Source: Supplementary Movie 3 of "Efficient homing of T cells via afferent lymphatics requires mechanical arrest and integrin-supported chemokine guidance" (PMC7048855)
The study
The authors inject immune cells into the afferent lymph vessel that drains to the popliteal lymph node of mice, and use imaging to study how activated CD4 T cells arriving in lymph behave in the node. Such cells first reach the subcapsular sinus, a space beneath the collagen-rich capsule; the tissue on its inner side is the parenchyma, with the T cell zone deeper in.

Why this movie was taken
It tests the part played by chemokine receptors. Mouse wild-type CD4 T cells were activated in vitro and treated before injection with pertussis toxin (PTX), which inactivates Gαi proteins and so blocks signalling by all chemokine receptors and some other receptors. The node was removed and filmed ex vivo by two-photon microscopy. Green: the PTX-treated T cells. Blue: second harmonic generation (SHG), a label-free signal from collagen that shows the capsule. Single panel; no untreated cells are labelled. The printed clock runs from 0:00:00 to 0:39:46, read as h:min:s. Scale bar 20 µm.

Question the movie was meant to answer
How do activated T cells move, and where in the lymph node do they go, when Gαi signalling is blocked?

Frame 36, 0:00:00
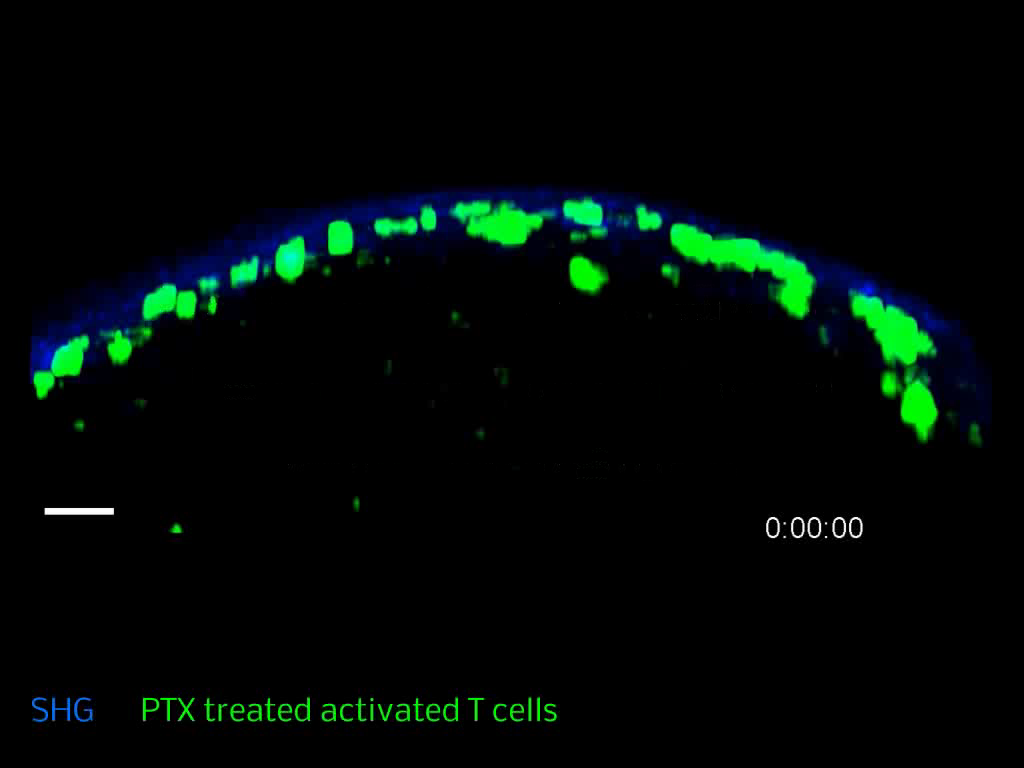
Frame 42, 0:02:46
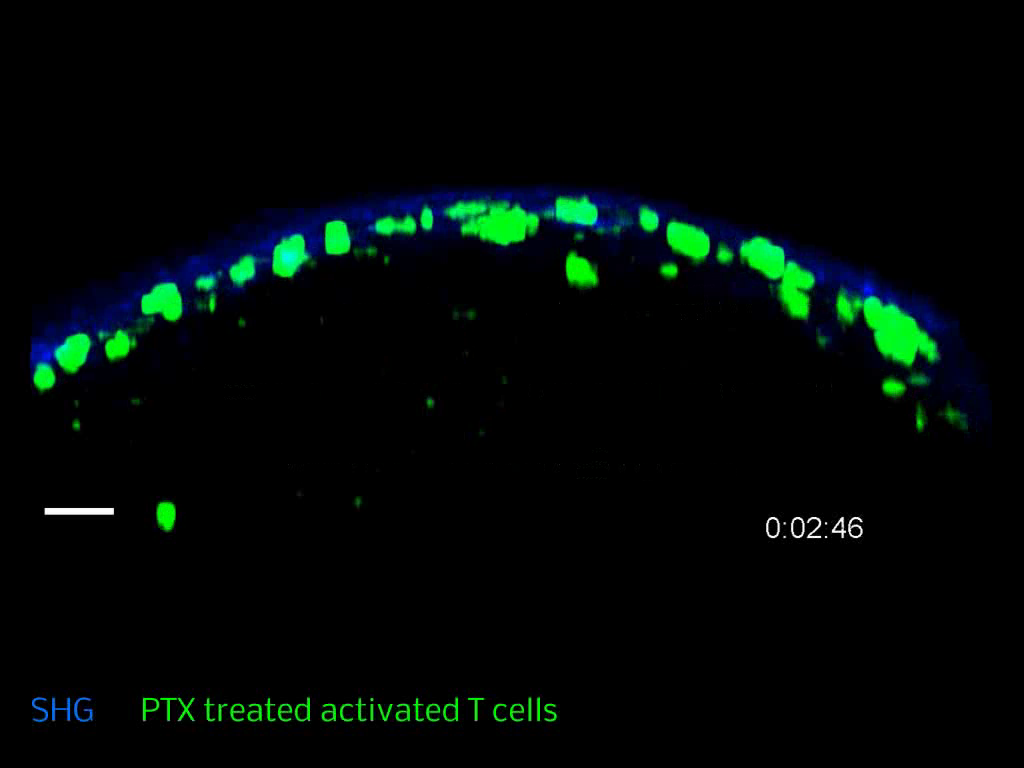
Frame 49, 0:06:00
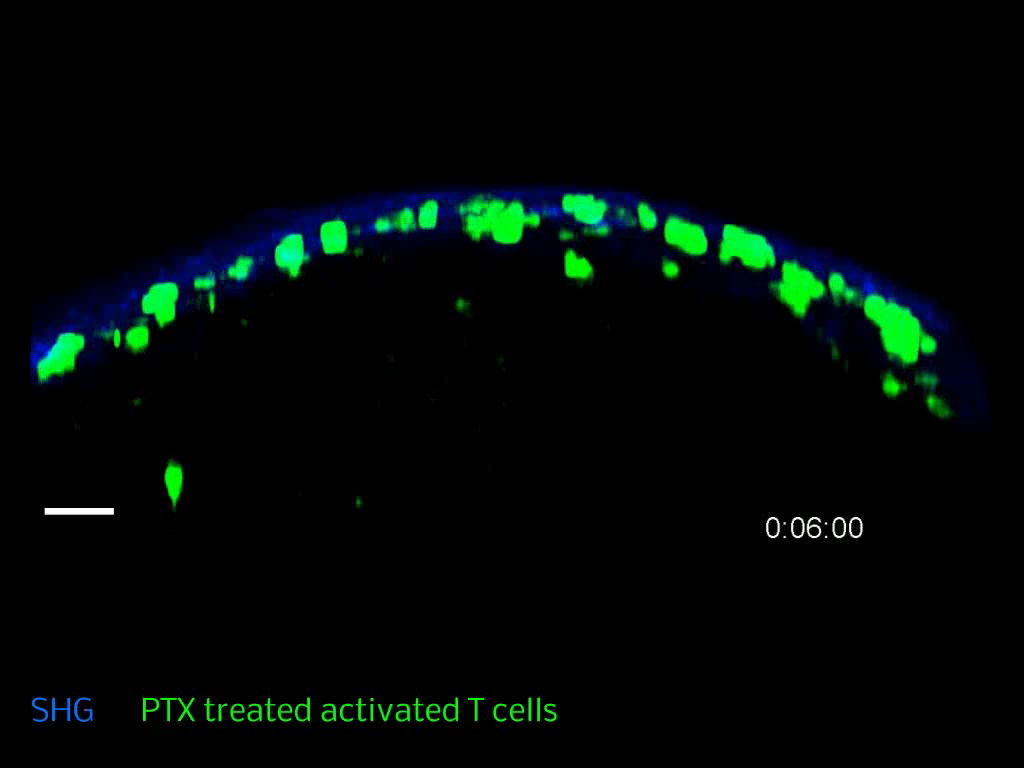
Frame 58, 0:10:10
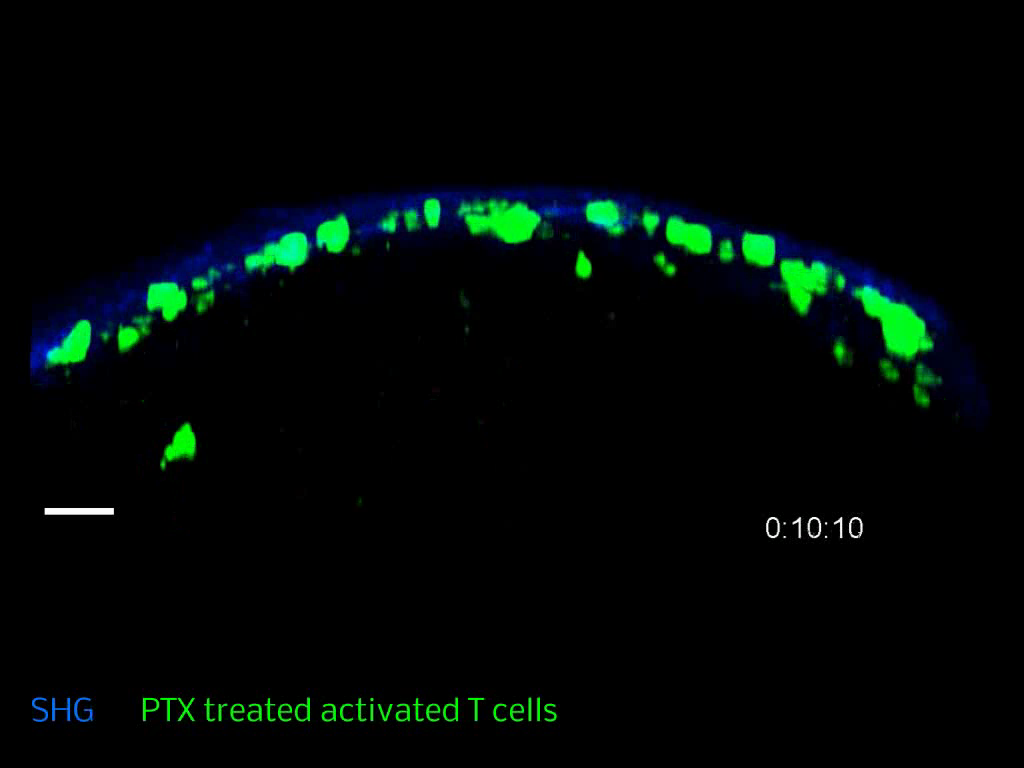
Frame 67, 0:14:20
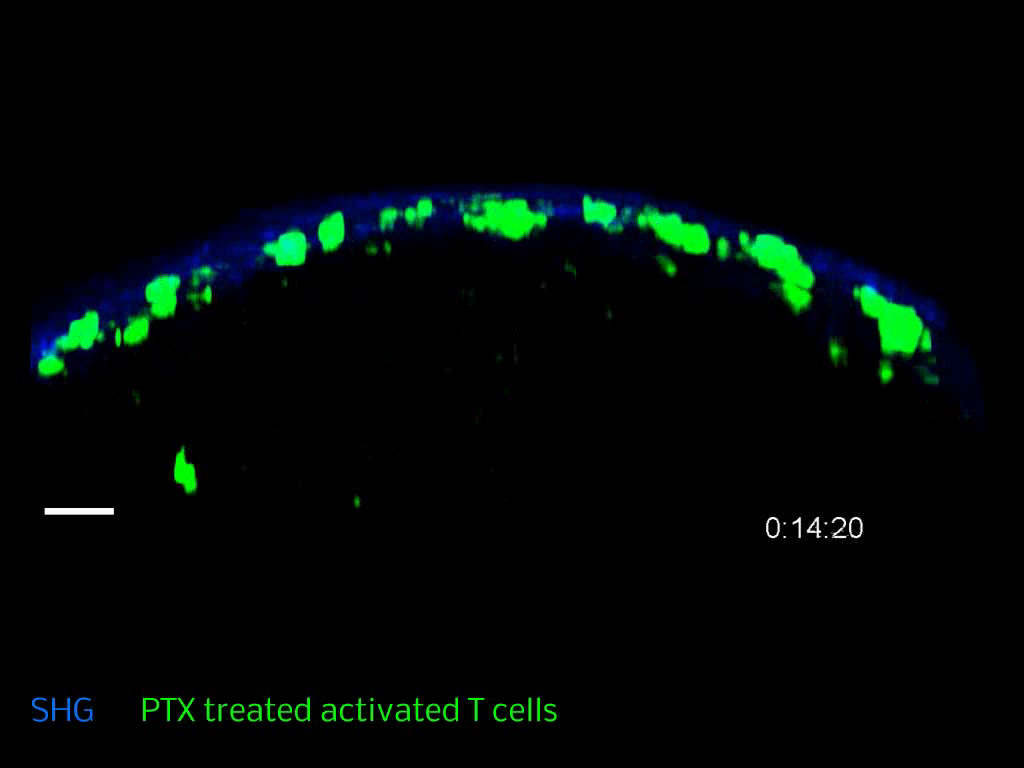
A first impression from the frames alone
A PTX-treated T cell travels outward, from about 60 µm deep to the sinus region. Seen: a whole cell enters from the deep limit, works capsule-ward through stalls and one reversal, and touches the band about 33 min later. The clearest long journey in the movie therefore runs opposite to the expected entry route. Known: PTX should block chemokine receptors and also Gαi-coupled S1P receptor signalling, so neither usual type of guidance should steer it. Inference: chance persistence, stromal or conduit tracks, Gαi-independent guidance, or incomplete PTX action. The field drifts outward by about 4 µm, judged from a fixed deep speck, which is far too little to explain the path. How the cell first got so deep was not filmed.

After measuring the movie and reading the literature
Signal-blocked T cell wanders out, then turns back
One T cell with its chemokine signalling blocked did move about 45 µm from deep in the lymph node out to the edge of the sinus, but it then turned inward again, and the authors already report that such cells wander back to the sinus.

Limits first. Only one deep PTX-treated cell can be followed (1 of 1, in one movie), and no other opened movie shows PTX-treated cells in depth. What steers it, if anything, is untested.

Activated T cells arriving in lymph normally cross the subcapsular sinus floor and head inward to the T cell zone. Here pertussis toxin (PTX) removes Gαi signalling, and the first reader noticed a cell going the other way.

What is seen: the cell comes from the floor of the imaged volume. Its centroid is 65 µm below the outer capsule edge at frame 47, about 52 µm at frames 60-63, back to about 61 µm at frame 69, 32 µm at frame 90 and about 19 µm at frame 109. Drift is only 2-3 µm. The outward trip is real.

The first reader's range stops at frame 109, when the cell touches a band cell. It then parts from it, moves sideways and sinks to 28.5 µm by frame 122. This is a visit to the sinus edge, not a clear entry. Projection overlap or a swap with the band cell is not fully excluded.

Cause is inferred. I favour undirected basal motility (about 60%). The cell's straightness (0.35) and displacement (46 µm) fall within the PTX-treated population means in Fig. 8f, and its speed is at their low end, although those cells were in the sinus. It was picked as the most striking journey and could only be followed upward from the deepest plane. Against this, 47 of 70 steps point outward, and rotating blocks of its own steps reproduces the climb in only 0-12% of runs, depending on block length. That leans against chance, but the test failed its own control on synthetic tracks, so I give it little weight. Radial stromal tracks or residual guidance stay open. S1P receptor-dependent movement into the sinus is known for innate-like lymphocytes and memory B cells.

Untreated tracks in Movie 2 run inward in 48 of 53 early cases, with the caveat that authors may have selected them.

The source paper already states the finding: PTX-treated cells in the parenchyma "were observed to migrate back into the SCS lumen on several occasions", citing this movie and Fig. 4d. Fig. 4d shows this field with a deep cell on the same flank. Fig. 6 shows fewer and shallower PTX-treated cells in the parenchyma, with a few deep ones. Supplementary Fig. 7 shows the toxin working up to 20 h. What remains is a depth trace and one inward turn. Low interest.

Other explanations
1. Stromal or conduit tracks that happen to run radially (about 20%). For: fairly straight second climb, f75-89. Against: the cell reverses and turns sideways. Untested; no stroma labelled.
2. Gαi-independent or residual Gαi guidance to the sinus, e.g. S1P (about 12%). For: S1P receptor-dependent movement into the sinus is shown for memory B cells and innate-like lymphocytes; low chance values above. Against: the cell leaves the sinus edge after contact; Supplementary Fig. 7 shows no CCL21 calcium response up to 20 h after PTX, which does not exclude one resistant cell.
3. Drift, projection or identity swap (about 8% that one materially changes the story). Drift is too small. Contact with the band could be projection overlap. At f107-112 the cell overlaps a band cell; the T-shape at f112 and detachment at f116-122 favour one continuous cell but do not prove it, so the final inward turn is less certain than the outward path.

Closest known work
PMC7048855 (source; passages and figures opened): same cells, treatment and movie; states the return to the sinus. Left over: only the depth trace and the final inward turn of one cell.
PMC5017864 (passages opened): innate-like lymphocytes exchange between parenchyma and sinus; entry to the sinus needs S1pr1, return needs LFA1/ICAM1. Same direction, but guided and not PTX-treated T cells.
PMC9072412 (passages opened): memory B cells enter the sinus guided by S1P and return by CCL21. Same contrast.
PMC4865483 (passages opened): review; PTX cuts T cell speed in nodes by 40-50%, motility remains; LPA as Gαi-independent contributor. In its in vitro stromal assay PTX stopped migration completely, which differs from this movie.
PMC8231499 (passages opened): lymph-derived neutrophils stay mostly in sinuses; different cell.

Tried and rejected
Drift as cause: rejected. Single-step random walk null: gives about 0, but destroys the visible persistence. Block-rotation null as a decisive test: rejected after its own control failed. Nearest-blob tracking after f106 jumped to the band cell; replaced by a local mask and checked by eye. More deep cells: none; other cells stay within about 17-32 µm or fade in and out. Movie 2 control: median +58 µm inward for early tracks, largest outward excursion 42 µm in 1 of 89 tracks, possibly a linking error; tracks may be author-selected, so not a rate comparison. Movie 7: top view.

